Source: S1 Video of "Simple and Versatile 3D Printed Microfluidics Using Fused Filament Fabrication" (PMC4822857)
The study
The authors make microfluidic devices with an inexpensive filament-extrusion 3D printer, and test channel accuracy, light transmission, pressure tolerance, droplet formation and use with living cells.

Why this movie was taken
It is part of the tests of optical imaging through the printed plastic. Stem cells (human dental pulp stem cells are the only ones the paper describes) were stained with CellMask Orange, a plasma membrane dye, suspended in PBS and imaged under flow in a device printed in clear polylactic acid (PLA). For the matching still figure, the device is 3 mm thick with the channel embedded 1.5 mm deep. Single panel; red is fluorescence (532 nm epi-illumination, 590/50 nm emission filter, inverted microscope, 4x or 10x objective; which one is not stated). Camera frame time was 18 ms; whether the file plays every camera frame is unsure, and about half of its frames are repeats. No clock or scale bar; flow rate not given.

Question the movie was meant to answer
What can be seen of fluorescently labelled cells through the printed device while fluid flows, and how do they move?

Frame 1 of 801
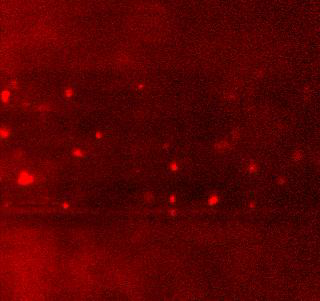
Human dental pulp stem cells, most likely, are suspended in PBS inside a channel printed in clear PLA. These cells normally spread and crawl on a surface; detached cells generally round up, and they have no means of swimming. Any fast travel should therefore come from the fluid. At this scale flow is normally laminar, so cells in mid-channel should outpace those near the walls, while any that have settled or stuck should lag or stay put. CellMask Orange inserts into the plasma membrane, so it marks where each cell is but says nothing about its stem-cell state or, by itself, its viability. The movie tests whether that signal survives passage through the plastic well enough to follow cells in flow.

At this moment the cells are sparse and mostly separate, about a dozen of them compact and bright within a darker band that is probably the channel, with a straight edge suggesting one wall. Each appears as a filled spot because a membrane outline is not resolved here. Fainter, blurred spots are probably cells at other depths, though weaker staining or debris is possible. One large, lobed spot may be a small clump. The haze beyond the band probably comes from the plastic and scattered light. A single frame cannot show which cells are moving.

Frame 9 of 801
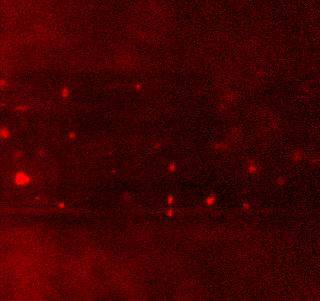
The fluid is carrying the cells along the channel, all in one direction parallel to the wall, but at very different speeds. A few fast cells travel several cell diameters, and one bright cell leaves the field downstream. Many, including the large probable clump, creep less than one diameter, and several spots do not move at all.

Position across the channel cannot explain this alone. The fast cells are in the middle part of the channel, as expected for laminar flow, but a fast cell and a motionless spot lie at nearly the same distance from the wall, and slow cells also sit well away from it. Depth probably adds the rest. Laminar flow slows toward the floor and roof, so the creeping cells are likely skimming or rolling near one of them, as settled cells would, while the fast ones ride nearer mid-depth. The motionless spots are probably stuck or resting cells, though debris or dye on the plastic would look the same.

One fast cell fades as it travels, perhaps by drifting out of focus or entering dimmer illumination; dye loss is unlikely this quickly.

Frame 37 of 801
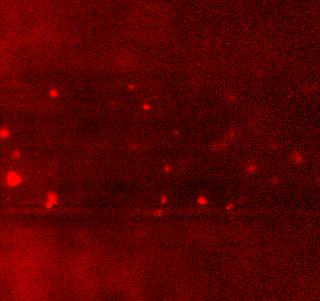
The flow keeps shearing the suspension into layers, and cells in different layers now pass one another. A blurred cell near the wall travels several times faster than the slow cell downstream of it and finally overlaps it. They look like one lobed body, but with such different speeds they are probably at different depths, so this need not be adhesion. Another fast cell crosses the image of a stationary spot and has left it a moment later, while the spot stays put, so there is no sign of capture.

Two neighbouring slow cells strengthen the depth explanation: the one closer to the side wall pulls ahead, the reverse of what distance from that wall alone would give. The large probable clump still creeps without breaking up.

One fast cell changes from a faint blur to a compact, bright spot as it moves downstream, probably by coming into focus, though stronger illumination there may add to it.

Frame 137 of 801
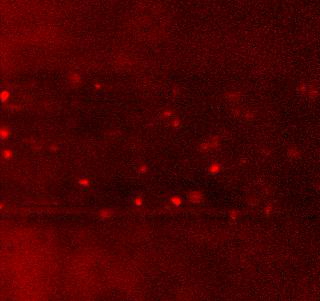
The flow holds fairly steady for most of this interval, then quickens in several layers at once over its last few frames, with cells at different distances from the wall lengthening their steps by roughly half. The large probable clump leaves downstream without visibly breaking up, while new cells, many of them blurred, enter upstream. The two cells overlapped earlier have separated, the faster one leaving first, so they were not firmly attached.

One spot in mid-channel that had held still until about frame 40 starts to creep downstream, and it speeds up several-fold when the flow quickens. It had probably been resting on or weakly held by the plastic, so not every motionless spot is permanently stuck.

Depth still helps explain the speeds. One fast cell overtakes a slow cell beside it at about seven times its speed, and two others at the same distance from the side wall also differ, the upstream one moving more than twice as far and becoming brighter.

Near the downstream end, one spot holds its place and is probably stuck, while its neighbour slips slightly downstream, perhaps rolling on the plastic. Some faster cells dim there although the haze is brightest, so loss of focus is more likely than weaker illumination.

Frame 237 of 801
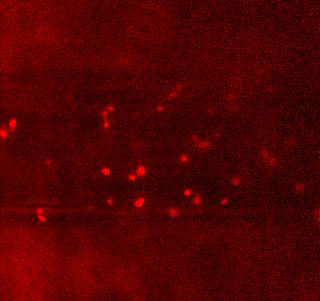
The flow is weakening: cells at several distances from the wall take shorter and shorter steps downstream, so the faster pace reached at the end of the last interval does not last. Most lose roughly two-fifths of their speed, including several slow ones, which fits a drop in driving pressure.

Two slow cells lose far more. One mid-channel cell that had been advancing steadily from upstream brakes until it barely moves, and another next to the wall creeps to near rest. A pressure drop alone would slow every layer in the same proportion, so these two are probably touching or settling onto the plastic, since cells are generally denser than PBS. This movie cannot measure depth directly.

Layers still slide past one another: one fast cell closes on a bright slow cell and now lies beside it, with no evidence of adhesion.

Downstream, one spot remains stuck, while the neighbour that had been slipping leaves the field, which supports loose contact or rolling. Cells crossing the wall line look double, probably because the plastic edge distorts their images, so this need not mean pairing or division.

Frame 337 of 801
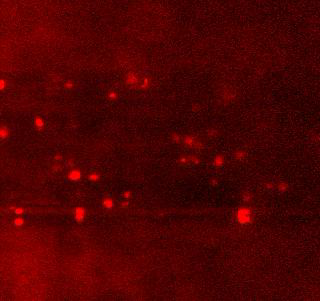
The flow recovers, so the weakening in my last note was temporary. Cells in several layers take lengthening steps downstream, many reaching roughly one and a half times their starting speed or more. Sinking cannot explain this shared acceleration, so I now favour fluctuating driving pressure as the main cause of the earlier slowdown.

The two cells that braked do not restart. The mid-channel one is now motionless, and the one next to the wall shifts by only a fraction of its diameter, although neighbours at similar distances from the wall speed up. The plastic has therefore probably captured them, by adhesion or in a surface groove; their images cannot show which.

The fast cell that lay beside a bright slow cell leaves it, passes a second slow cell and exits without pausing, confirming no lasting attachment. Those two slow cells now appear as one elongated body, because the upstream one has been steadily catching up; whether they touch or merely overlap in depth is unclear. A third cell joined their image only briefly.

One downstream spot holds its place even through the faster flow, strengthening the case that it is stuck.

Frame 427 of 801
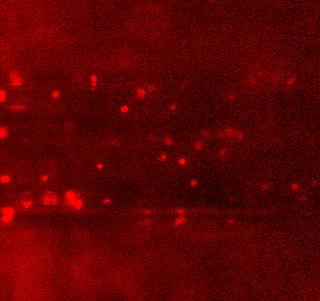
The flow eases from its recent peak to a fairly steady pace, and shear keeps pulling overlapping cells apart. The large bright body at the wall line separates lengthwise into two, and the gap widens steadily because the leading part travels roughly half again as fast. It was therefore either two cells overlapping at different depths or a loose pair. The plastic edge doubles each image, so the four spots there are probably two cells, not division products.

Next to the wall, a bright body resolves into a stationary spot and a creeping cell, while a third cell overtakes the creeper. In mid-channel, a slow cell crosses another stationary spot and continues downstream. Both stationary spots are the cells that braked earlier, and they still hold, so their capture has now outlasted a full recovery of the flow. A further slow cell passes the stuck spot near the downstream end and leaves. None of the passing cells is held by those already stuck, although brief contact cannot be excluded.

One fast cell finally appears streaked along the flow, probably from motion during the exposure rather than cell stretching.

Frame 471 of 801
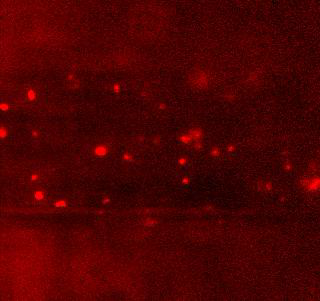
The flow stays near its recent pace, and shear keeps sorting overlapping cells by speed. Near the wall, what looked like one large lobed body proves to be at least three cells: a fast one moves off downstream and leaves, while two slow ones remain and draw apart, the rear one creeping less. Such different speeds argue against a firm aggregate.

Farther from the wall, one fast cell crosses the image of a slow cell, briefly making it look larger, while another passes close beside it at roughly five times its speed. A still faster cell enters mid-channel as a blur, becomes compact and bright, and crosses a slow cell without stopping, probably at another depth. Several spots hold their places throughout, so the fluid is not dislodging them.

At the wall line, one pair of spots travels downstream together, supporting a doubled image of one cell. A large, lobed body, possibly a new clump, is entering upstream.

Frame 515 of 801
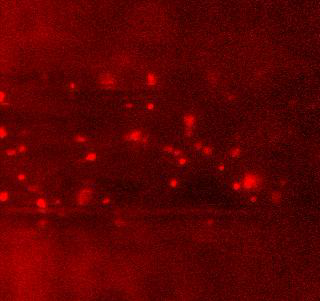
The flow picks up again partway through. Cells in several layers lengthen their steps together, most by roughly a quarter to a half. This again fits fluctuating driving pressure. The slowest creepers barely respond, as expected if contact with the plastic limits them, and several stationary spots still hold, including the two cells that braked to a halt earlier.

Shear keeps unmixing overlapping cells. Toward the side opposite the visible wall, one large blur divides into two bodies, the leading one moving about twice as far; the trailing one becomes brighter and more compact, probably by coming into focus. In mid-channel, a lobed group leaves one spot behind, exactly where it was, so that lobe was probably a stuck cell or debris. The other lobes move on at similar speeds, so they may be loosely joined or just share a layer.

The possible clump moves in as one broad body and gains on a slow cell ahead. Its outline changes, so overlapping cells remain possible.

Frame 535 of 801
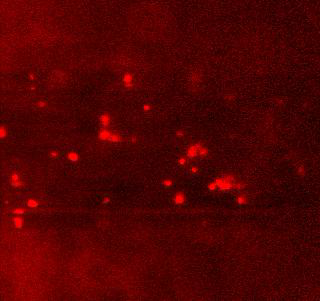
The flow stays fairly steady, and shear now breaks down the possible clump's image. A small cell emerges from its downstream side, runs ahead several times faster and reaches a slow cell, while the remaining lobed mass keeps pace with the slow cell just ahead of it. My earlier reading of one broad body gaining on that cell was therefore probably partly overlap; the remaining lobes could still be a loose clump or cells sharing a layer.

Other groupings come apart too. Two cells that start nearly touching in mid-channel separate: one leaves the field, and the other crosses a slow cell without being held. Beside them, a two-lobed body splits into a fast cell and a creeper moving about a tenth as far.

Near the visible wall, a blurred cell passes a slow one, becoming compact and bright, probably by coming into focus. Several stuck spots still hold, and no passing cell is visibly captured.

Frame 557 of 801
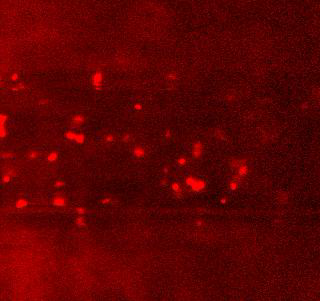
The flow strengthens, and cells in several layers speed up by roughly a third late in the interval. Shear breaks up the possible clump's image further: the slow cell ahead, which had kept pace, now moves about a third farther than the central mass, while a small cell upstream barely creeps and is left behind. The central two lobes still move together, so they may be joined or share a layer. A bright mid-channel pair also keeps its spacing, lying almost along the flow, while a cell beside it travels about three times as far. Nearby, two lobes separate at very different speeds, as overlapping layers would.

Near the visible wall, a fast cell crosses a stationary spot, the near-wall cell that braked earlier, and the spot remains in place. In mid-channel, another overtakes a creeper without being held.

Toward the opposite side, a broad blur becomes very bright and compact as it overtakes a slow cell and exits, probably by entering focus. Cells there gain striped or doubled images, suggesting that a second plastic edge, perhaps the other wall, distorts them.

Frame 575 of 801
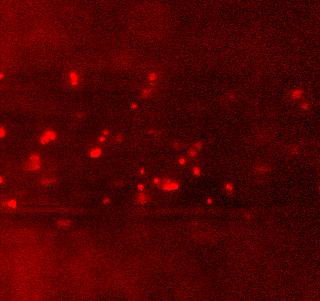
The flow passes its recent peak and begins to ease slightly, and shear now turns the bright mid-channel pair end over end. Its two lobes, until now about one cell diameter apart along the flow, come side by side within a few frames and swap ends, the lobe nearer mid-channel finishing ahead. The turn runs in the direction expected if the fluid moves faster toward mid-channel. The rapid flip after a long aligned stretch suggests two joined cells tumbling, since an elongated rigid body in shear rotates in this uneven way (Jeffery orbit; PMC8830520 describes such tumbling), although one cell overtaking another is not yet excluded.

The possible clump's central mass stays together while the cell ahead draws farther away. On its wall side, a blurred cell passes at about five times its speed without being held. Just upstream, one creeper barely advances while a neighbour travels about ten times as far, again fitting different depths.

Another fast cell sharpens in mid-channel, then blurs again as it overlaps a slow cell, probably crossing the focal plane or passing uneven plastic. Near the visible wall, a faster cell merges with a creeper's image and leaves, while the creeper remains. Several stuck spots still hold.

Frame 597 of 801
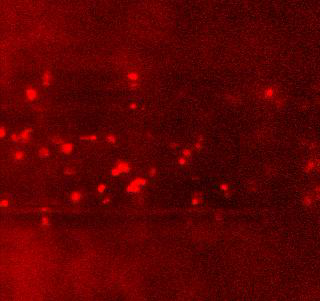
The flow eases slightly, with cells in several layers taking gradually shorter steps, while shear makes the larger rearrangements. The mid-channel pair that swapped ends now keeps a fixed spacing, about one cell diameter along the flow, just as before the flip. An overtaking cell should have kept pulling ahead, so a loose doublet that tumbled is now the better reading.

Near the visible wall, two fast cells in turn cross the same stationary spot. Both brighten and sharpen beyond it, and the first then exits; the spot holds, with no sign of capture. Toward the opposite side, a lone creeper stops almost completely while its neighbours keep moving, so it is probably touching the plastic.

The possible clump's mass overruns a small creeper at its downstream end, and the merged body goes from lengthwise to compact to slanted. Tumbling or lobes sliding past one another could both do this; the outline alone cannot prove adhesion. The slow cell ahead still draws away. Just beside the clump, a new lobed body looks like another aggregate but probably forms as a faster cell catches a slow one.

In mid-channel, a broad blur becomes compact and bright while passing two creepers, through focus or clearer plastic. At the wall line, one slow cell's image becomes two spots across the plastic edge, supporting optical doubling rather than division.

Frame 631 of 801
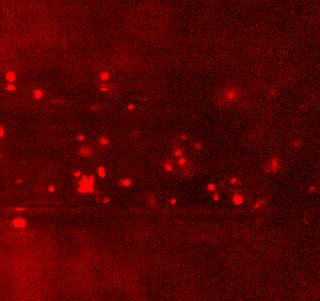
The flow keeps easing gently, and the overlaps noted last time come apart. The small creeper overrun by the possible clump reappears on its upstream side and is left behind, so it was passed rather than captured. The lobed body beside the clump splits as its faster cell runs ahead, as suspected. The central mass stays together but becomes squarish and many-lobed, so a loose clump turning or cells overlapping remain possible. The cell ahead no longer draws away and now keeps pace.

In mid-channel, a creeper slides past a motionless spot without stopping; that spot is the cell that braked and lodged much earlier. The lone creeper that stopped toward the opposite side advances less than half a cell diameter. A cluster of bright cells leaves downstream, while a spot at that edge stays put, consistent with sticking.

Toward the opposite side, a fast, blurred cell becomes compact and bright almost where another did at the start. That recurrence suggests uneven plastic locally sharpens the image, so I would now rely less on cells changing depth. Paired spots on two slow cells there travel exactly together, supporting optical doubling.

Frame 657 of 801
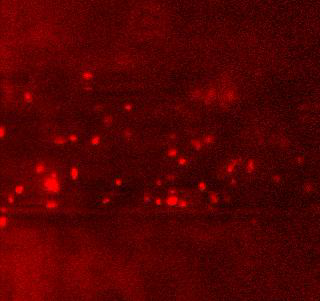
The flow goes on easing slightly, and shear keeps carrying fast cells past slow ones. One fast cell overlaps the possible clump, making it briefly triangular, then emerges downstream, crosses the cell ahead and leaves without being held. A second merges with the slower cell behind the clump, skirts the clump's mid-channel side at nearly four times its speed and finishes ahead.

The central mass holds together, still paced by the cell ahead. Its small downstream lobe lags at a constant distance from the wall, so that part of its changing outline is probably one cell being overtaken rather than the tumbling I considered earlier.

Beside the visible wall, one cell crosses a stationary spot and another passes a creeper; neither is captured, and the spot stays put. Toward the opposite side, a bright slow cell fades to a blur after a short advance, while a faster blur closes from upstream. Uneven plastic could cause that fading, though a depth change remains possible.

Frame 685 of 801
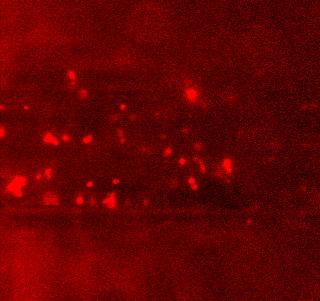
The flow is now clearly weaker than at its peak and still falling, and shear finishes separating the clump's overlapping parts. The small lagging lobe comes out on the clump's upstream side, still at the same distance from the wall, confirming that it was a creeper being overtaken. The central mass stays together, but a faster small cell now catches its wall side and looks like a new lobe, so the outline still cannot prove adhesion.

Creepers do not simply follow the flow. One nearer the visible wall, which had been moving steadily, comes almost to rest and is crossed by a faster cell without holding it. The creeper that had rested toward the opposite side instead moves on, although the flow is weaker. Such stopping and starting suggests intermittent contact with the plastic.

In mid-channel, a fast cell crosses two creepers in turn, briefly enlarging each, and finishes ahead of both. A stuck spot at the downstream edge stays put.

Toward the opposite side, the cluster of blurs divides: its leading cell runs about six times as far as the slow body behind. That body becomes compact and very bright, through refocusing, uneven plastic or two blurs overlapping.

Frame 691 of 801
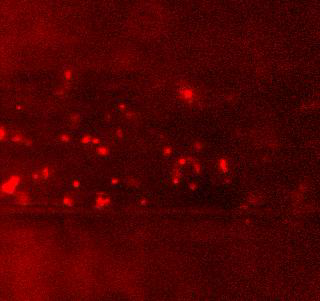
Over these few frames the flow barely changes, with cells in several layers taking nearly even steps, so shear rather than pressure drives the rearrangements. In mid-channel, a small cell slides off a nearly motionless partner, travels over ten times as far and draws up behind another creeper. Upstream and nearer the visible wall, a two-lobed body likewise splits, its faster half leaving a nearly stationary spot. Neither pair was firmly joined.

A blur passing near that spot completes a ring of spots, but their different speeds point to chance alignment rather than cell assembly.

One fast, faint cell in mid-channel abruptly becomes compact and bright, while a bright lobed body farther downstream fades and stretches into two faint parts. Uneven plastic or defocus could explain both, and the parting lobes suggest overlapping cells.

Near the wall, faster cells merge with the images of two slower bodies. The large mass near the downstream edge becomes more slanted, but its changing outline still cannot establish adhesion.

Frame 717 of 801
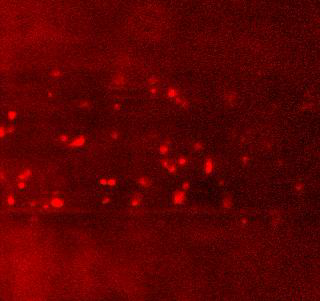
The flow weakens further, and shear takes apart the groupings noted last time. The possible clump's large mass leaves downstream without visibly splitting, so whether its lobes adhere remains unresolved. The ring breaks up: one member stays put while another runs about five times as far as the creeper it closes on, confirming a chance alignment. That creeper, which had come almost to rest, is moving again at its earlier pace although the flow is weaker, so it was released from contact with the plastic rather than pushed by a surge.

Near the visible wall, the lobed body moves off and leaves one spot that never shifts. That lobe was the cell that crept in and lodged there much earlier. In mid-channel, the rear spot of a bright pair crosses its creeping partner and runs ahead; the creeper's image then merges with another faster cell's.

Toward the opposite side, the very bright body separates into slow parts moving at different speeds, favouring overlapping cells for at least some of its brightness. Farther downstream there, a faint blur becomes broad and very bright before leaving, probably through refocusing or uneven plastic.

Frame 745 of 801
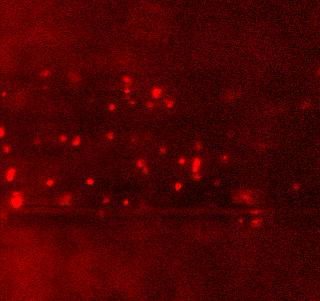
The flow continues to weaken gradually, and shear keeps running faster layers past slow ones. In mid-channel, at least three fast cells in turn cross the images of two nearly motionless spots, briefly making them elongated, and none is held. Another fast cell separates from a stationary spot upstream, brightens partway and reaches the downstream edge, having gone about four times as far as the large body beside the visible wall. The bright pair again overlaps and parts, its rear cell travelling nearly five times as far as the creeper.

A two-lobed mid-channel body fades and then brightens while its lobes stay together, the lobe nearer the wall drawing level with the other. They may be a loose doublet or cells in neighbouring layers; uneven plastic or defocus could cause the fading.

Two slow bodies gain new lobes as faster cells catch them, so these need not be growing aggregates. At the wall line, one slow cell's image sharpens into spots on either side of the plastic edge that advance together, again favouring optical doubling.

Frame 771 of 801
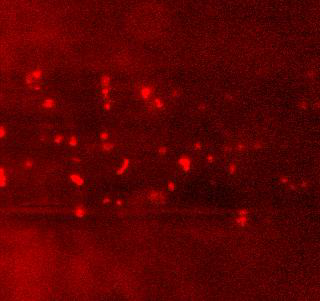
The flow weakens only slightly more, and shear both makes and undoes apparent groupings. In mid-channel, a fast cell slips off an elongated body, going about ten times as far, passes a slanted pair and merges with the image of a creeper downstream. The elongated body itself creeps onto a stationary spot, the cell lodged there since the earlier weak phase, so the new compact shape is probably overlap rather than adhesion.

The slanted pair begins upright across the flow and tilts as its wall-side lobe gains slightly. That fits either a loose doublet turning in the shear or two cells in neighbouring layers.

Toward the opposite side, two spots moving together draw level with a slower one. The resulting column is a chance alignment. Two faster cells pass that slower spot without being held and merge into one bright image downstream.

Near the visible wall, a blur becomes broad and very bright, then exits after the large slow body, probably through refocusing or uneven plastic. A doubled cell at the wall line overruns a nearly motionless spot; whether they touch is unclear.

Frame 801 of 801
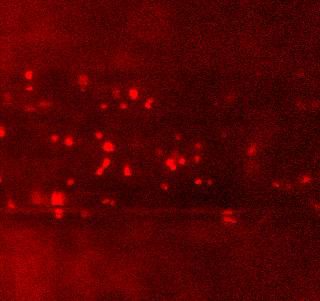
The flow is at its weakest since the peak as the movie ends, the fastest cells now moving at about half the speed they reached near frame 557. Shear still undoes most of the last groupings. The column toward the opposite side breaks up as its paired spots outrun the slower one, confirming chance alignment. There, two faster cells each cross a bright slow cell at roughly five times its speed and emerge free. In mid-channel, another crosses the elongated body and runs on. That body creeps on past the lodged cell, which is again distinct and unmoved, so they had only overlapped. The slanted pair tilts a little more, then keeps a fixed slant and moves as one with a clearer waist. This favours a loose doublet, though cells sharing a layer remain possible.

Near the visible wall, overlapping blurs cross a stationary spot and a creeper before one becomes compact and very bright downstream. Such brightening has recurred there, favouring uneven plastic over a depth change.

Overall, the membrane dye lets cells be followed through the PLA as flow carries them passively at very different speeds, set by position across the channel and probably by depth and contact with the plastic. Blurring, doubling and overlap prevent reliable judgement of size or viability, and usually of adhesion.

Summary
PBS flow carries the cells, most likely human dental pulp stem cells, passively along the PLA channel. No calibrated clock is available, so times are frame numbers. From frame 9 the cells all travel one way at very different speeds: some cross several diameters while others creep or hold still. The fastest mid-channel cells outrun the fastest near either side more than fourfold, as laminar flow predicts. Neighbours at equal distances from the side wall still differ several-fold, so depth and contact with the plastic probably matter too. The flow quickens near 130, weakens to about 245, recovers by 315, eases by 427, rises from about 481 to a peak near 555, then falls steadily to 801, when the fastest cells move at about half their peak speed. Fluctuating driving pressure best explains these shared changes, although sinking or contact may add to the later slowing of individual cells.

The plastic captures at least two moving cells. A mid-channel cell brakes by 237 and is fixed from about 247; a near-wall cell almost stops by about 240 and is fixed from about 340. Neither restarts when the flow strengthens. Cells passing over them are not held. Shear keeps merging and separating other cell images: a body at the wall line parts by 427, a ring of spots at 691 breaks up by 717, and a column at 771 breaks up by 801.

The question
The movie answers this largely. CellMask-labelled cells can be detected and followed through the printed PLA, and they move with the flow at widely different speeds (frames 9, 37, 137 and 535). Changes in flow (237, 337, 557, 801) and arrest on the plastic (237, 337) are also readable. What it does not resolve is membrane outline, true size or viability. Cells double at the wall line (427, 597, 745), and moving cells roughly double in brightness on their way downstream, so illumination and uneven plastic shape the signal; streaks along the flow also appear in the paper's cell-free dye movie. Depth is inferred rather than measured, and without a scale bar, flow rate or reliable timing, absolute speeds cannot be given.

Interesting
1. Contact with PLA looks all-or-none in some cells and intermittent in others. Two cells travel several diameters, brake far more than their neighbours and lodge (237, 337). Other creepers pause and restart out of step with the flow: one rests until about 40 and then moves, another stops near 581 and moves again after 650, and a third rests around 671–691. That arrest happens is fairly sure; adhesion, settling and printed grooves remain possible causes. Compare coated and uncoated PLA, and cells with inert beads, with depth measured.

2. More bright spots occupy the channel late than early, about 35 against 20. Only two clear additions are lodged cells; most of the extra spots are moving or creeping, and more fast cells also pass. A denser suspension therefore probably arrived, with slow cells accumulating as a smaller contribution. The increase is fairly sure; its cause is not. Count inflow and outflow, and measure the input density.

3. One bright pair is probably a true doublet. It keeps a fixed spacing along the flow from about 529 to 555, flips end over end around 569, then keeps the same spacing to 597, as a rigid elongated body tumbling in shear would and an overtaking cell would not. Confidence is moderate. The slanted pair (771–801) and the clump's central mass (557–691) are less certain. Incomplete dissociation or re-adhesion could leave such doublets. Image at higher magnification through glass, label membranes in two colours, and compare before and after gentle dissociation.

